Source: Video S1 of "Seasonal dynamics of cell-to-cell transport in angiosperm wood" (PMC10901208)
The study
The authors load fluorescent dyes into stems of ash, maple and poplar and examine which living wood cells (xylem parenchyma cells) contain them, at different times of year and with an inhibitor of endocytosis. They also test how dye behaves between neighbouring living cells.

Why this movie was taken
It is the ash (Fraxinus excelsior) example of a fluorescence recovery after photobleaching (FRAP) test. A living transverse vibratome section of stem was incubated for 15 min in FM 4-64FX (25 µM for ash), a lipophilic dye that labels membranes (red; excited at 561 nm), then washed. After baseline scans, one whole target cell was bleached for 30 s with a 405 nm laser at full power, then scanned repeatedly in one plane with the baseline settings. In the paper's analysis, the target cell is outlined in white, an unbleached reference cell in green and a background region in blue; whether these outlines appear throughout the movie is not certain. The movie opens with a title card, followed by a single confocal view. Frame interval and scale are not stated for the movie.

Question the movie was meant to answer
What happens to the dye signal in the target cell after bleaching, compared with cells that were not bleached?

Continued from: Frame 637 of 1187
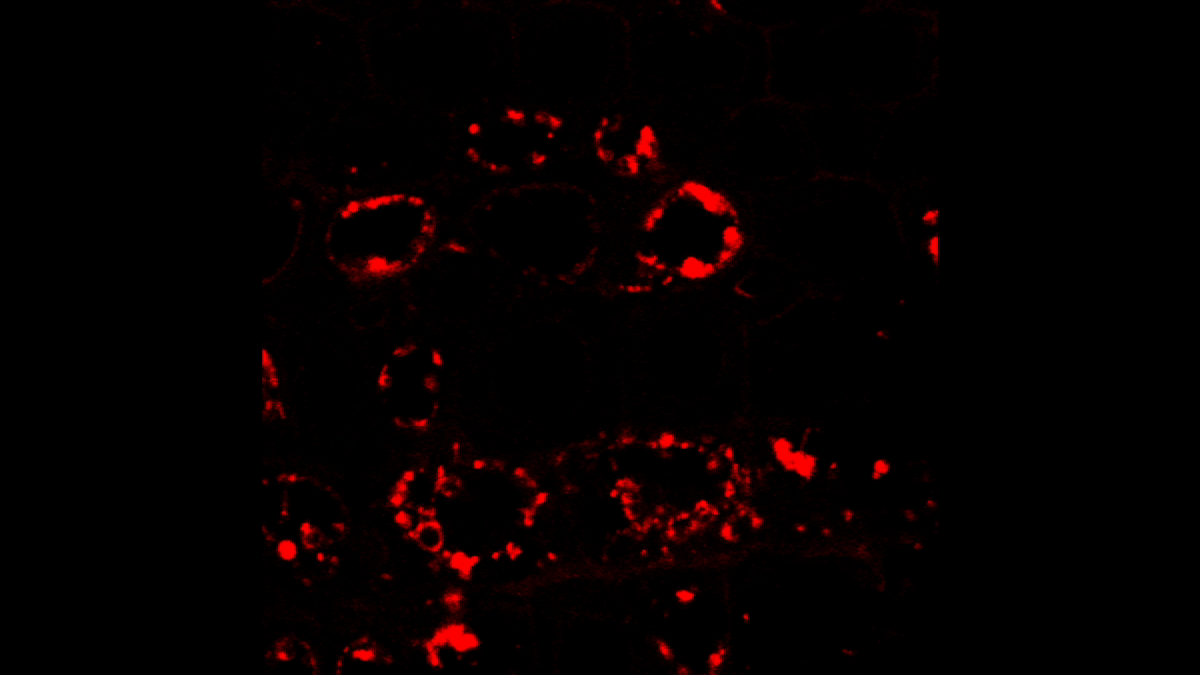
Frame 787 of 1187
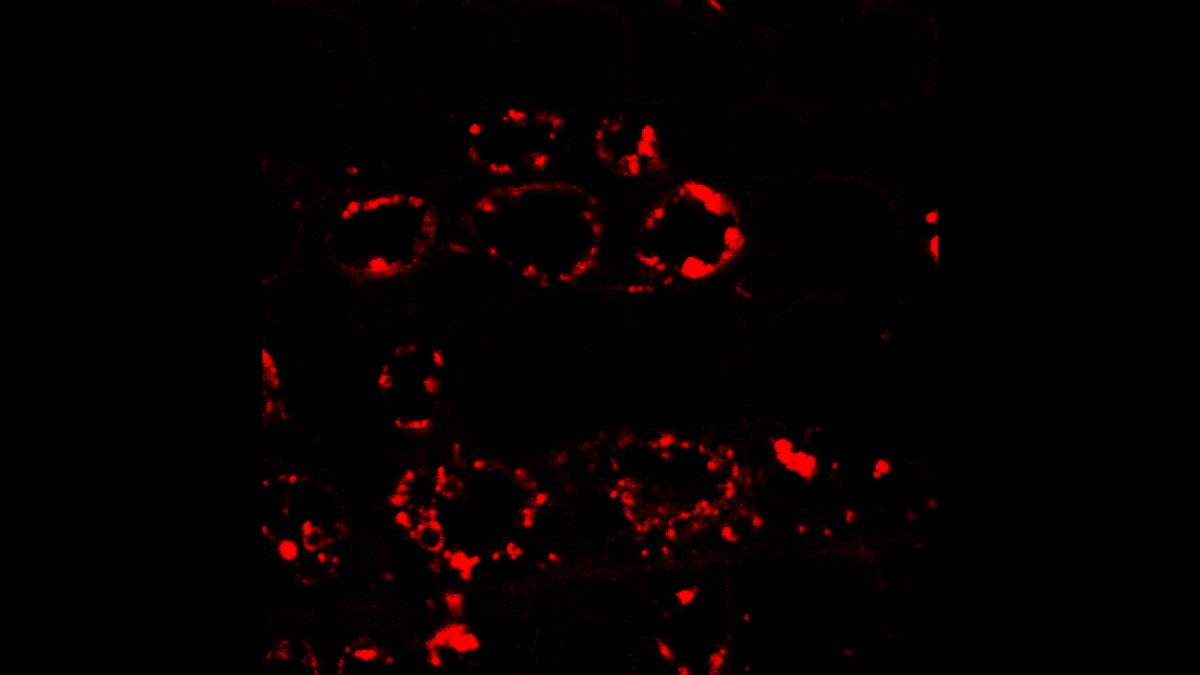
The bleached cell is regaining FM 4-64FX, from about 10% to 35% of its original signal. The first dark view is a single held scan, so it does not show a delay: once later scans follow, the edge brightens at once and smoothly, fastest at first. Refilling is therefore greater than expected if the dye were locked in non-exchanging membranes, though without a time scale I cannot call it fast.

The vessel-facing edge, which was bleached least completely, regains about half its signal and other sides roughly a quarter to a third, with no visible front spreading from one neighbour. The beads reappear at their original places, so most are probably the same organelles or membrane patches receiving fresh dye, or recovering bleached dye, rather than new organelles drifting into the plane.

The small cell on the far side also recovers, mainly in its bleached half, while its other half dims slightly. Dye redistributing within that one cell could do this, and unbleached depths of the target could refill it in the same way; entry through pits remains possible. The dimmer flanking cell loses more signal than the brighter one or the ray cells, but loses at least as much on its side away from the target, so it is not identified as a donor. A small cell beside the vessel brightens about 14% without targeted bleaching, so organelle movement or focus drift also alters signal here.

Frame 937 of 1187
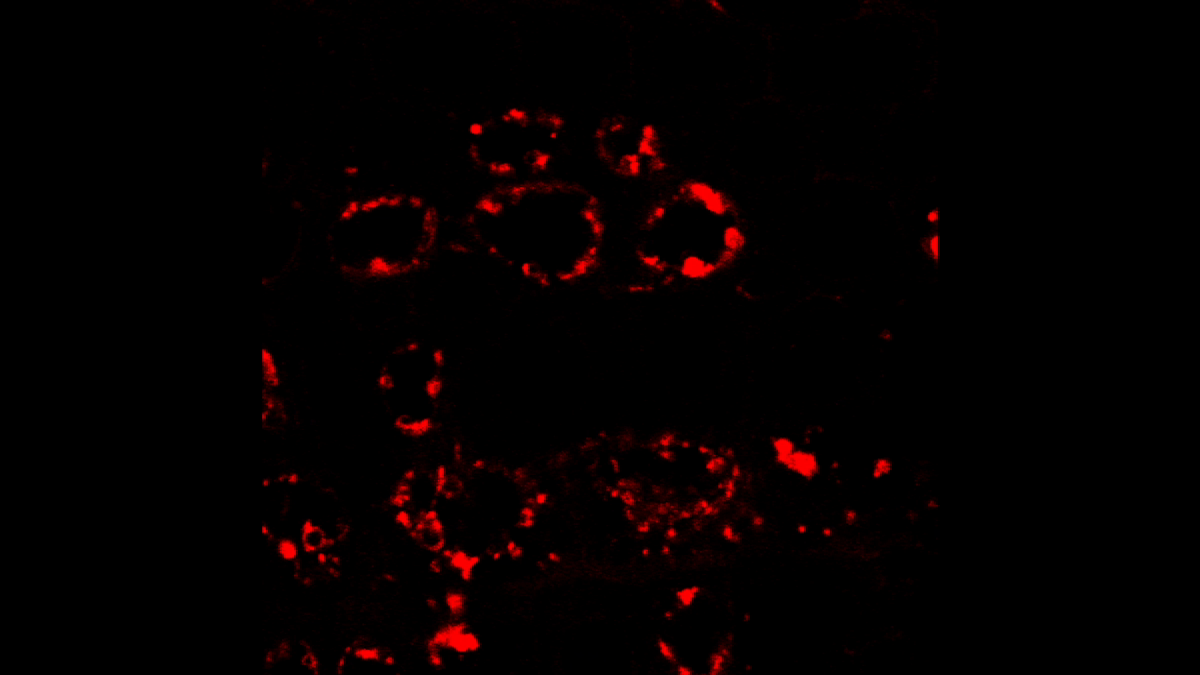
The bleached cell is still regaining FM 4-64FX, but more slowly, from about 35% to 45% of its original signal, and mainly in beads. The patches on its vessel-facing edge and on the edge toward the brighter flanking cell brighten most, while the thin rim elsewhere changes little. One bead on the vessel-facing edge opens into a small ring, suggesting dye on the membrane of a vesicle or small vacuole. Dye gathering in organelles already in place would explain this better than smooth spreading through the plasma membrane alone, though slow movement of organelles into the plane could add to it.

Most unbleached cells fade by about 10–20% in this interval, including ray cells across the vessel that are unlikely to be direct donors. Scanning or slow focus drift probably explains much of that loss, so fading in the flanking cells cannot be read as donated dye. Measured against the fading cells, the target's share rises from about 0.38 to 0.56, which supports real refilling, though its source remains open. The small cell beside the vessel brightens by a further 15% without having been targeted, so a gain in one plane is not by itself proof of transfer.

The large ring in the ray cell narrows and distorts while a smaller ring in the next ray cell sharpens, so organelles are changing shape or shifting through the plane.

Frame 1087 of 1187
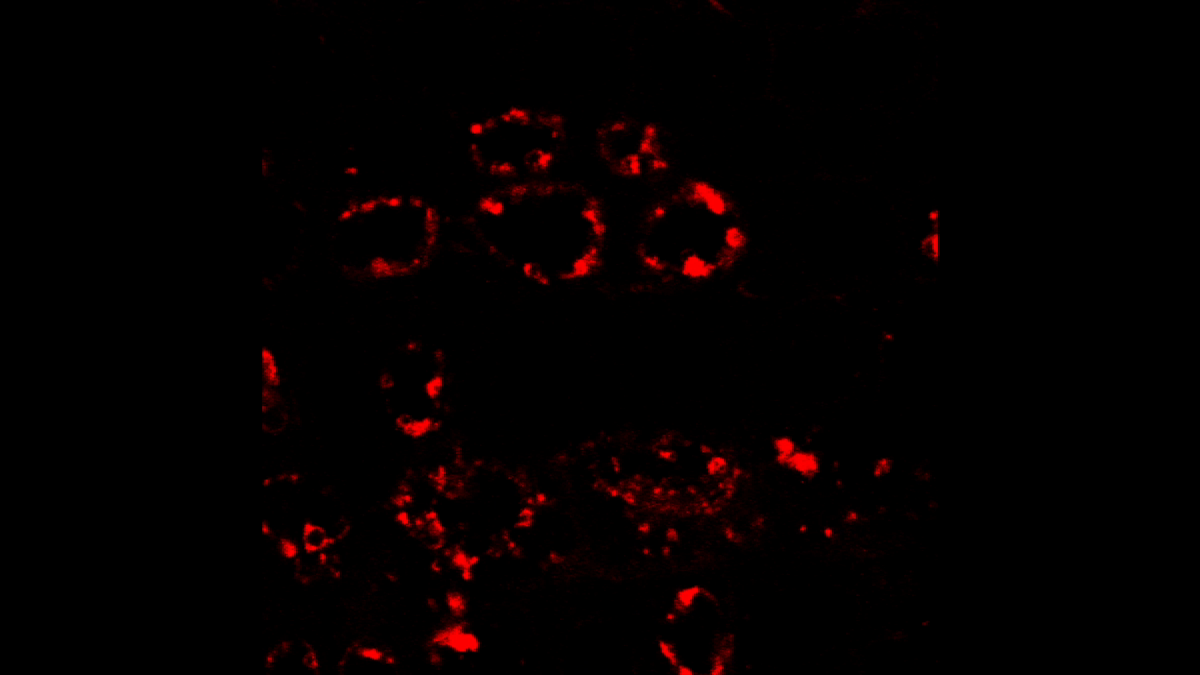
The bleached cell's signal has levelled off at about half its original value, and FM 4-64FX is concentrating in fewer places. The patches on its vessel-facing edge and beside the brighter flanking cell thicken, while the weak rim toward the dimmer flanking cell fades. The small ring persists. Its pattern now matches the original less closely, so labelled organelles are probably clustering, swelling or drifting through the plane.

The levelling does not mean that supply has ended. The flanking cells and ray cells lose a further 13–19% over the same scans, so the target holds its signal while they fade, and its share relative to unbleached cells rises from about 0.56 to 0.72. Continued refilling balanced by loss from scanning fits this better than a spent dye pool, provided the reference cells fade for the same reason.

That condition is doubtful because change is uneven. In the small cell beside the vessel, minor beads fade while two large bodies grow. One cell beyond the ray gains signal and a more complete edge, and the large ray-cell ring loses its outline. Organelle movement or slow focus drift therefore contributes, and the source of the recovered dye remains unresolved.

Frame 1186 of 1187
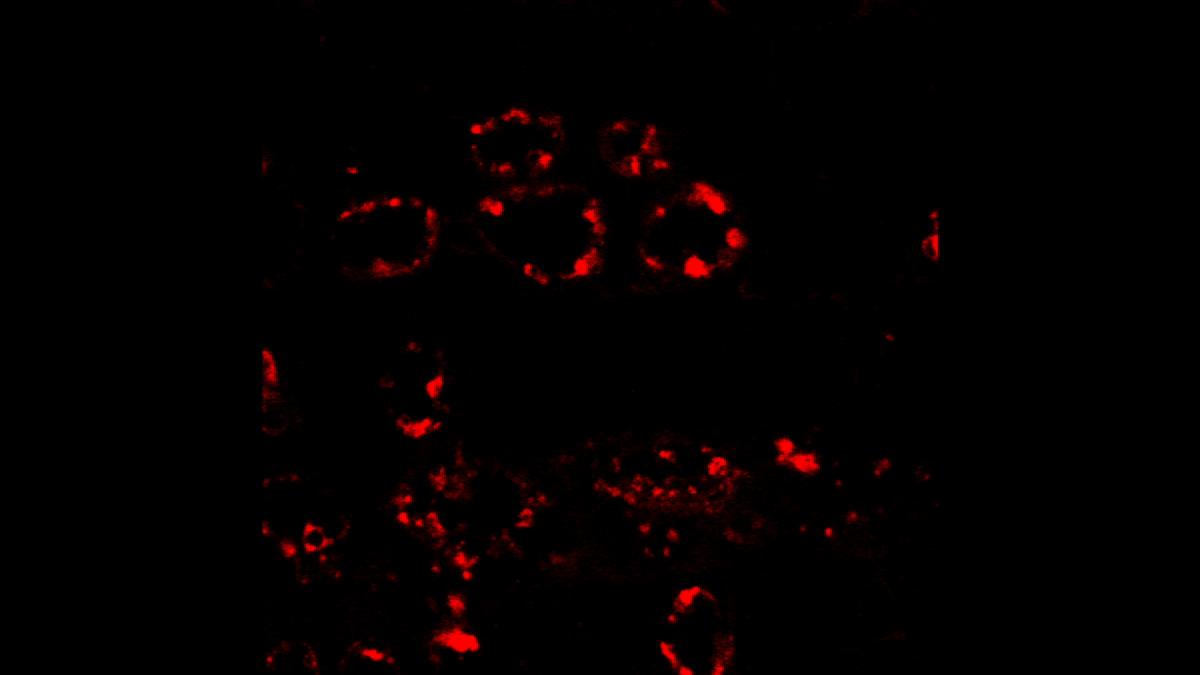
The bleached cell has reached a plateau at just under half its original signal: FM 4-64FX stays in the same few patches along its edge, including the vessel-facing patch and the small ring beside it. The beads hold their places, so rapid streaming is not delivering labelled organelles. Recovery is very uneven. The vessel-facing edge and the edge toward the brighter flanking cell hold roughly three quarters of their original signal, but the edge toward the dimmer flanking cell holds less than a sixth, so there is no sign of dye entering through that wall.

The flanking and ray cells keep their largest deposits but lose about another tenth of their signal, while the target loses only about 4%. A continuing supply to the target is therefore probably masked by fading from scanning or focus drift.

Overall, the target lost about 90% of its signal and regained part of it, while most unbleached cells faded by roughly 35–55% after the bleach and two brightened. This fits dye passing between living cells, but refilling from unbleached depths of the same cell or spontaneous recovery of bleached dye could look alike. Bleaching an isolated cell or blocking plasmodesmata would help to separate these.

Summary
Ash xylem parenchyma cells are the living network among dead vessels and fibres, and plasmodesmata can join them to one another. Times are frame numbers because no clock is shown; the title card fills frames 1–118.

In the baseline (frames 121–635, held images), living cells hold FM 4-64FX as beads in a thin layer against the wall. Ray cells also contain labelled bodies and rings, so much of the dye is probably on internal membranes, while the vessel lumen and most surrounding cells are nearly free of it.

At frame 637 the target has lost about 90% of its signal. Stray light has also bleached a small cell on its far side by about 30%, mostly in the half facing the target. This dark scan is held to 689. Recovery then starts without a visible lag, reaching about 35% by 787 with beads back at their original places, 45% by 937 and a plateau near 47–50% from about 1037. Dye gathers into a few patches and a small ring. After the bleach, most unbleached cells fade steadily by roughly 35–55%, while a cell beside the vessel and another beyond the ray brighten by about a third to a half.

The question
The movie answers this partly. The target loses about 90% of its FM 4-64FX signal and regains part of it to just under half, while most unbleached cells dim, so a general brightening of the field cannot explain the recovery. Because those cells fade, the target's share relative to them keeps rising, from about 0.1 after the bleach to 0.4 at 787, 0.56 at 937 and nearly 0.8 at the end. The plateau therefore probably hides continuing supply. These values are approximate, because the display clips the brightest deposits and slow focus drift may change the reference cells.

The source of the returning dye is not shown. The dimmer flanking cell fades fastest early on, but as much on its far side as beside the target, and the target's edge facing it recovers least. No front enters from one side. Transfer from neighbouring cells fits, but so do refilling from unbleached depths of the same cell, movement of organelles into the plane and spontaneous recovery of bleached dye. The small partly bleached cell brightens in its bleached half, so redistribution within one cell is plausible here. Without a time scale, no rate can be given, and no reliable mobile fraction.

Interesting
1. The returning dye first restores the original bead pattern (787), then gathers into fewer patches and a ring (887 to 1186). The same organelles may be refilling and later clustering, or bleached dye may be recovering in place. I am confident of the pattern but not of the cause. Z-stack FRAP with endosome and vacuole markers, and a fixed-tissue control, would help.

2. Ray cells contain many labelled bodies and rings, whereas the target and its flanking cells hold dye mainly at the edge (421, 787). Ray cells may internalise more dye or have more divided vacuoles, but cutting damage is possible. I am moderately sure of the difference in this one section. Viability staining and a loading time course in thicker sections would test it.

3. Two cells that were not targeted, one beside the vessel and one beyond the ray, brighten while most others fade (787 to 1186). Dye may be redistributing without any bleaching, or the focus may have drifted. My confidence in a biological cause is low. Z-stacks of unbleached sections, live and fixed, would separate these.

